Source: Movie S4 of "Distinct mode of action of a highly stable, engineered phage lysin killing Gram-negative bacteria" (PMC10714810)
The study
The authors examine how lysin 1D10 acts on the Gram-negative bacterium Acinetobacter baumannii. 1D10 is a fusion of four modules: the peptide cecropin A, a short flexible linker, a cell wall-binding domain and an enzymatic domain directed at peptidoglycan. They compare it with cecropin A alone and with a truncated version lacking the enzymatic domain, on pads giving high or low internal (turgor) pressure.

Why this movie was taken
It is the 1D10 test in human serum, meant to keep turgor pressure low; companion movies use dilute buffer for high turgor. A. baumannii RUH134 cells were washed in complement-inactivated human serum, mixed with 2 µM 1D10 just before imaging, and placed on an agar pad made with serum diluted to 60%. Images appear to be phase contrast, in greyscale, with no fluorescent marker; cells look dark on a grey background. Single panel. The printed clock runs from 2 to 34 min over 66 frames, so about 30 s per frame. Scale bar 5 µm.

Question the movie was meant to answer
What, if anything, changes in the shape and phase-contrast appearance of the cells over time with 1D10 under low turgor pressure?

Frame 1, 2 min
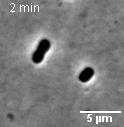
These two *A. baumannii* cells still hold their rod shape and dense contents two minutes into the recording, shortly after 1D10 was added. One is a short coccobacillus about 2 µm long. The other, just over 3 µm, narrows at its middle, so it was probably dividing, with two daughters still joined at the septum. Both are uniformly dark with smooth edges; because phase contrast tracks dry mass, this indicates that the cytoplasm has not leaked out in bulk. It cannot exclude small membrane lesions or early wall damage.

In Gram-negative bacteria generally, the inner membrane holds in solutes and turgor pushes it against a thin peptidoglycan mesh. That wall and the stiff outer membrane outside it share the load and preserve the rod. 1D10 could attack several layers: cecropin A is known to disrupt membranes and may carry the fusion across the outer one, giving the enzymatic domain access to peptidoglycan.

Serum, with complement inactivated, is meant to lower the osmotic difference and so the turgor. The test is whether a weakened wall then bursts, slowly loses its shape, or leaks while keeping its outline. Rounding would point to wall failure, and fading to loss of cytoplasm.

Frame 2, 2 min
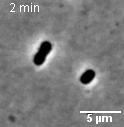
Both *A. baumannii* cells are still holding their envelope and contents over this interval of about half a minute. The short cell keeps its rod shape, the longer one keeps its narrowed middle, and both remain as dense as before with no bulge, bleb or faded region. Their slight displacement is shared by the specks around them, so the pad drifted and the bacteria did not move themselves.

The lack of change argues against abrupt bursting in these first moments, but it does not show that 1D10 is inactive. The fusion may still be crossing the outer membrane, or may already be cutting peptidoglycan bonds without enough loss to deform the cell. With turgor presumably low, a partly cut wall carries little load and could keep its shape for some time. Very dark interiors would also hide a small loss of dry mass.

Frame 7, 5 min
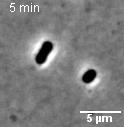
Both *A. baumannii* cells probably contracted slightly while keeping a closed envelope and dense cytoplasm. Their dark outlines are about 5–8% smaller than at 2 min. Most of the longer cell's change comes early, the shorter cell's more gradually, and both then level off. The longer cell's waist also looks shallower, but that is too subtle to read as division failing or reversing.

One explanation is that cecropin A-type membrane damage lets small solutes and ions escape. Water would follow, the remaining turgor would fall, and the stretched envelope would recoil while large molecules stay inside. Osmotic adjustment to the serum pad could do the same without any 1D10 action. The stronger bright fringe beside each cell means a focus shift could account for some or all of the apparent shrinkage.

Neither cell swells, blebs, rounds into a sphere or fades, so if peptidoglycan is already being cut, the remaining pressure is not forcing the wall outward.

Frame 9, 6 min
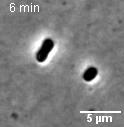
Both *A. baumannii* cells keep a closed, rod-shaped envelope and most of their dense cytoplasm, and the slight contraction noted earlier holds without going further. Neither outline returns to its size at 2 min, which makes a real loss of turgor, or adjustment to the serum pad, more likely than a passing focus error. The longer cell's waist is again clear, so the shallower waist at 5 min was probably a focus effect.

The one possible new feature is in the longer cell: a faint, slightly paler patch inside one of its two halves, near the pole, clear only at 6 min. If it persists and spreads, it could mark local loss or rearrangement of cytoplasm beneath a membrane lesion, as might follow cecropin A-type damage. For now it is too weak to separate from a focus change, since the bright fringe also shifted.

Neither cell bulges or rounds up, so any wall cutting by 1D10 has not yet visibly deformed them, as expected if little turgor pushes on the wall.

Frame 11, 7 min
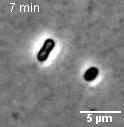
The longer *A. baumannii* cell is now changing internally and contracting slightly while its envelope keeps the dividing-rod shape. The pale patch seen in one half at 6 min was the start of this: within about 30 s both halves have paler cores, and by 7 min these are broader and brighter inside a still-dark rim. Its dark outline shrinks about 5% at the same time. The shorter cell stays uniformly dark and the same size, so a focus shift across the whole field is an unlikely cause.

Most simply, 1D10 has permeabilised the inner membrane, probably through its cecropin A module, because cecropin A alone also gives pale cores in the companion serum movie. In *E. coli* attacked by another membrane-active peptide, inner-membrane failure coincides with a similar shrinkage, put down to loss of osmolytes [PMC5509375]. The bright fringe here has strengthened, whereas loss of dry mass should weaken it. Water loss that concentrates the cytoplasm could make the core look paler, because phase contrast can reverse in very dense objects; the brighter fringe may itself exaggerate the shrinkage.

Neither cell swells or bursts, as expected if turgor is low. The cells' different timing probably reflects unequal susceptibility or exposure.

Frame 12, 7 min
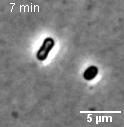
The longer *A. baumannii* cell keeps changing inside an envelope of unchanged size and shape. Over roughly 30 s its pale cores become slightly clearer, and the one in the upper half now reaches further toward the waist. A dark rim persists all around, and the waist remains, with no bulge or bleb. The step is small, so the change is continuing gradually rather than as a sudden emptying.

That pace would fit solutes and water moving through membrane lesions, probably made by the cecropin A module, while most macromolecules stay inside. The bright fringe remains as strong as before, which still gives no support for bulk loss of dry mass and leaves cytoplasmic condensation open.

The shorter cell remains almost uniformly dark. A very faint paler spot near one pole is too close to noise to count as the same process starting there. Any peptidoglycan cutting has still not deformed either cell.

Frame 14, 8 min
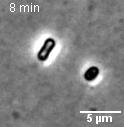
The same internal change now seems to be starting in the shorter *A. baumannii* cell as it advances in the longer one. In the longer cell the pale cores brighten and lengthen until they nearly meet across the waist. The shorter cell's faint paler spot near one pole has persisted and become clearer, and a weaker spot now lies near the other pole, with a fully dark zone between them. It therefore begins in two places, as in the longer cell, but one to two minutes later, probably reflecting a difference in 1D10 binding or entry.

Two pale domains per cell suggest a pre-existing division of the interior, perhaps by two nucleoids or a division site still too early to constrict the shorter cell; no label reports either. The pale zone's spread toward the waist of the longer cell suggests that its halves share cytoplasm or are equally permeabilised, though blur could bridge a thin septum. Its bright fringe is at least as strong as before, again favouring water loss and a denser cytoplasm over bulk leakage; slow focus drift could contribute, since both cells change.

Neither outline swells or rounds, so any wall cutting remains mechanically silent.

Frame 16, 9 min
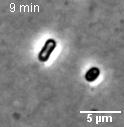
The longer *A. baumannii* cell has reached a slower phase, while the shorter cell's interior keeps changing gradually. In the longer cell the pale cores hold about the same brightness and extent as at 8 min. The link between them across the waist flickers over this interval, so it is weak evidence for a shared cytoplasm. In the shorter cell the pale spot near one pole and its weaker partner near the other both become a little clearer, but the middle of the cell stays dark.

So far the shorter cell has changed more slowly as well as later: the longer cell developed pale cores in both halves within about 30 s. Fewer 1D10-made lesions, or slower entry, may limit its exchange of solutes and water, or it may still be approaching the point at which its barrier fails. Its near-black interior could also hide a modest change.

Both outlines and bright fringes are essentially unchanged. The longer cell may be nearing a new osmotic balance inside an intact-looking envelope, which still gives no sign of bulk emptying or of wall failure.

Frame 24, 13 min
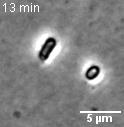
The shorter *A. baumannii* cell now undergoes the internal change already seen in the longer one, and quickly: between 10 and 11 min its two pale spots brighten and fuse across the dark middle into one pale core inside a dark rim. By about 12 min the core is paler than the medium. Once under way, the change takes about two minutes, much as in the longer cell, after a slow start. That suggests a threshold, probably enough 1D10 lesions to collapse the inner-membrane barrier. Its outline shrinks about 5%, mostly in length, as its bright fringe strengthens, again favouring water loss and a denser cytoplasm over bulk emptying, although a stronger fringe can also trim the apparent outline.

The longer cell moves on: its core dims toward grey while the other brightens, and its waist becomes shallow. A weakened wall could be relaxing at the division site, but a waist also shallows with cecropin A alone in the companion serum movie, so the enzymatic domain is not needed for this. Its lower pole turns paler and patchy only in the 13 min image, where the whole field shifts and both cores dim together, so that step is probably focus. Neither cell balloons or bursts.

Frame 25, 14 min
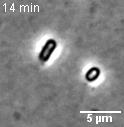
Both *A. baumannii* envelopes stay closed, and the shorter cell holds a pale-core state that it had already reached by 12 min. Its core is again brighter than the medium from pole to pole after a brief dip at 13 min that the longer cell shared, so this step is probably refocusing rather than fresh change. Dilution alone should only bring the core toward the medium's grey, so a core this pale with a strong bright fringe favours water loss and very dense cytoplasm that reverses phase contrast, although focus and fringe could add to it. Membrane lesions, probably from the cecropin A module, could drive this by letting ions and small solutes escape while macromolecules stay.

The longer cell's lower pole has lost the patchiness of 13 min, but its rim remains greyer than at the other pole and a small grey extension interrupts the bright fringe just outside it. This could be a little extruded material or a bleb, as 1D10 produces in the dilute-buffer movies, but it is too faint to separate from tilt or debris. That cell's core stays dimmer than its neighbour's, forming a narrow strip past a barely visible waist. With no swelling or rounding, any peptidoglycan cutting still meets too little turgor to deform either cell.

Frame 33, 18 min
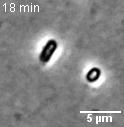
The longer *A. baumannii* cell is moving away from its pale-cored state, while the shorter cell largely stays there. In the longer cell the core dims gradually, losing most of its remaining brightness between 14 and 17 min and then pausing. The lower half darkens first: by 18 min it is almost uniformly dark, and a narrow pale strip remains mainly in the upper half.

If the pale core reflects contrast reversal in very dense cytoplasm, this darkening would mean that density is falling again, either because water and solutes re-enter through membrane lesions or because some macromolecules slowly leak out. The bright fringe is at most slightly weaker, so bulk emptying is not supported. The half that darkens first ends in the pole with the greyer rim and small grey extension, both still present, so exchange may be faster there; this is a guess. The shorter cell's core stays bright and narrows only marginally, which argues against a field-wide focus shift, though tilt of the longer cell could contribute.

Both envelopes remain closed rods, with no sign that wall cutting has released them into spheres.

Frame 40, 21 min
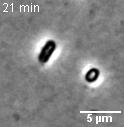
The shorter *A. baumannii* cell now seems to start the reversal that the longer cell began earlier, so both are probably passing through the same sequence at different times. Its pale core dims gradually and narrows as the dark rim thickens inward, while its outer outline hardly changes. By 21 min the core is mostly grey, with a small bright remnant. The longer cell darkens only a little more, keeping a faint strip mainly in one half.

If the pale core is contrast reversal in very dense cytoplasm, both cells are becoming less dense again, probably as solutes and water re-enter through membrane lesions or as macromolecules slowly leak. The bright fringes are only slightly narrower, so any loss of dry mass is modest. Because both cells now dim, slow focus drift is harder to exclude than I suggested at 18 min, although the staggered timing still favours a cell-by-cell process.

Neither rod swells or rounds, so re-entering water, if any, has not rebuilt enough pressure to deform a weakened wall.

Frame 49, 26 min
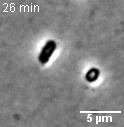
Both *A. baumannii* cells continue their slow reversal inside closed envelopes, with no sudden step. In the shorter cell the grey core shrinks a little further and becomes rounder as the dark rim thickens inward, while the outer outline stays about the same size. The longer cell is now dark almost throughout, with only a faint strip left in the half nearer its upper pole, and its outline begins to grow again by a few percent.

The longer cell also shows a shallow notch again on the flank facing its neighbour, clearest from about 24 min and still present as a shoulder at 26 min. This is probably the old division site; the waist remains much shallower than at 2 min.

Bright fringes narrow slightly around both cells. Darkening with slight regrowth fits water re-entering through lesions better than leakage alone, which would not enlarge the cell. A weaker fringe could itself make an outline look larger, but the shorter cell's fringe weakens too without any growth. Slow focus drift remains possible. Neither rod balloons, so low turgor still leaves any wall damage mechanically silent.

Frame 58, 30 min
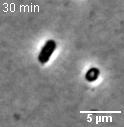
Both *A. baumannii* cells continue the slow reversal, and the longer one has nearly completed it. Its last pale strip breaks into faint specks and almost vanishes by 30 min, leaving it dark from pole to pole, much as at 2 min. The shorter cell lags: its grey core dims and shrinks a little more inside a thickening dark rim, without any abrupt step.

Looking like the starting state need not mean recovery. If the pale cores were contrast reversal in condensed cytoplasm, each cell may simply have fallen back below that density as water re-entered or macromolecules slowly leaked through lesions. The longer cell's outline is now about 7% larger than at 14 min, though still smaller than at 2 min, which favours re-entry of water in that cell; the shorter cell shows no such regrowth. The bright fringes weaken slightly again, yet strong contrast shows that most dry mass remains after about half an hour. Small specks in the pad stay about equally sharp, arguing against a large focus shift but not a slight one.

This modest regrowth produces no ballooning or bursting, so any peptidoglycan cutting stays mechanically silent, as low turgor would allow.

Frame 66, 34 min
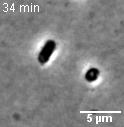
Both *A. baumannii* cells end the movie as closed rods still holding most of their dry mass. In the shorter cell the reversal continues slowly: its grey core flickers but is smaller and dimmer by 34 min inside a thicker dark rim. This cell is also stubbier, at least 10% shorter than at 2 min but no narrower, with a shallow dent in one flank. The longer cell loses the last specks in its upper half, while a faint grey patch develops in its lower half from about 32 min and is clearest near the pole at the end. That patch could mark local thinning of cytoplasm, perhaps early leakage, but a similar one at 13 min vanished, so focus or tilt remains possible.

Over half an hour the cells changed internally, one after the other, without bursting, ballooning or becoming spheres. That fits membrane permeabilisation with too little turgor to expose wall damage. Cecropin A alone and the fusion lacking the enzymatic domain give similar pale cores and later darkening in the companion serum movies, and a cell treated with that fusion also ends stubbier. The movie therefore does not show that peptidoglycan was cut, or whether the cells are dead; without an untreated serum control, osmotic adjustment also remains possible.

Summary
In Gram-negative bacteria, peptidoglycan and the outer membrane bear the force of turgor, while the inner membrane retains solutes. 1D10 could damage several of these layers. Here two *A. baumannii* cells start at 2 min as dense rods, the longer one constricted as if dividing. By 5 min both outlines are 5–9% smaller and do not regain that size. From 6–7 min the longer cell develops pale cores in both halves inside a dark rim. The shorter cell shows two faint spots, one toward each pole, by 8 min; they brighten and fuse at 10–11 min. Each outline shrinks about 5% more as its core pales beyond the medium and its bright fringe strengthens, so water loss and very dense cytoplasm, reversing phase contrast, explain this better than emptying. The change then slowly reverses, in the longer cell mostly from 13–14 min and in the shorter from about 18 min; the longer cell regrows about 8% by the end. Probably membrane lesions let solutes and water move while most macromolecules stay. Neither cell bursts.

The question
With 1D10 in serum, shape changes modestly and phase appearance clearly. Both cells remain closed rods to 34 min, without ballooning, becoming spheres or bursting. The longer cell ends about 8% smaller in outline with a shallower waist; the shorter is stubbier, at least 10% shorter but no narrower. Their interiors go from uniformly dark to pale-cored (brightest at about 8–10 min in the longer cell, 12–16 min in the shorter), then darken, almost completely in the longer cell. The movie answers the descriptive question for these two cells, but the cause only partly: turgor was not measured, focus and fringe affect apparent size, and no untreated serum control is shown. Companion serum movies with cecropin A alone, and with the fusion lacking the enzymatic domain, show similar paling and darkening. The cecropin A module is therefore sufficient, and the movie cannot show whether peptidoglycan was cut or the cells died.

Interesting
1. The neighbouring cells switch minutes apart, the shorter one after a slow start from two sites. Lesions may have to reach a threshold before the inner-membrane barrier fails, and the two sites may follow nucleoids or a future division plane. The delay and the two spots are clear; the rest is a guess from two cells. Imaging labelled 1D10 with a membrane-potential or DNA-entry dye and a nucleoid stain in many cells would test it. In *E. coli* attacked by the peptide LL-37, dividing cells lose outer-membrane integrity earlier [PMC5509375].

2. The pale-core state is transient in serum, whereas in the dilute-buffer movies of 1D10 and cecropin A pale cores have not darkened again by 12–20 min. Cytoplasm may condense and then regain water, which the longer cell's regrowth favours, or slowly lose macromolecules. Serum might supply solutes or proteins that enter; that is speculation. Quantitative phase imaging with focal stacks, cytoplasmic GFP and a regrowth test would separate these.

3. The longer cell's waist is shallow by 13 min and stays so, and a small grey extension appears at its lower pole. In dilute buffer 1D10 drives obvious protrusions at mid-cell and poles, so this could be a low-turgor trace of wall damage. However, a waist also shallows with cecropin A alone in serum, and the extension is near the limit of what can be seen. Fluorescent wall and outer-membrane labels, with and without the enzymatic domain, would test this.

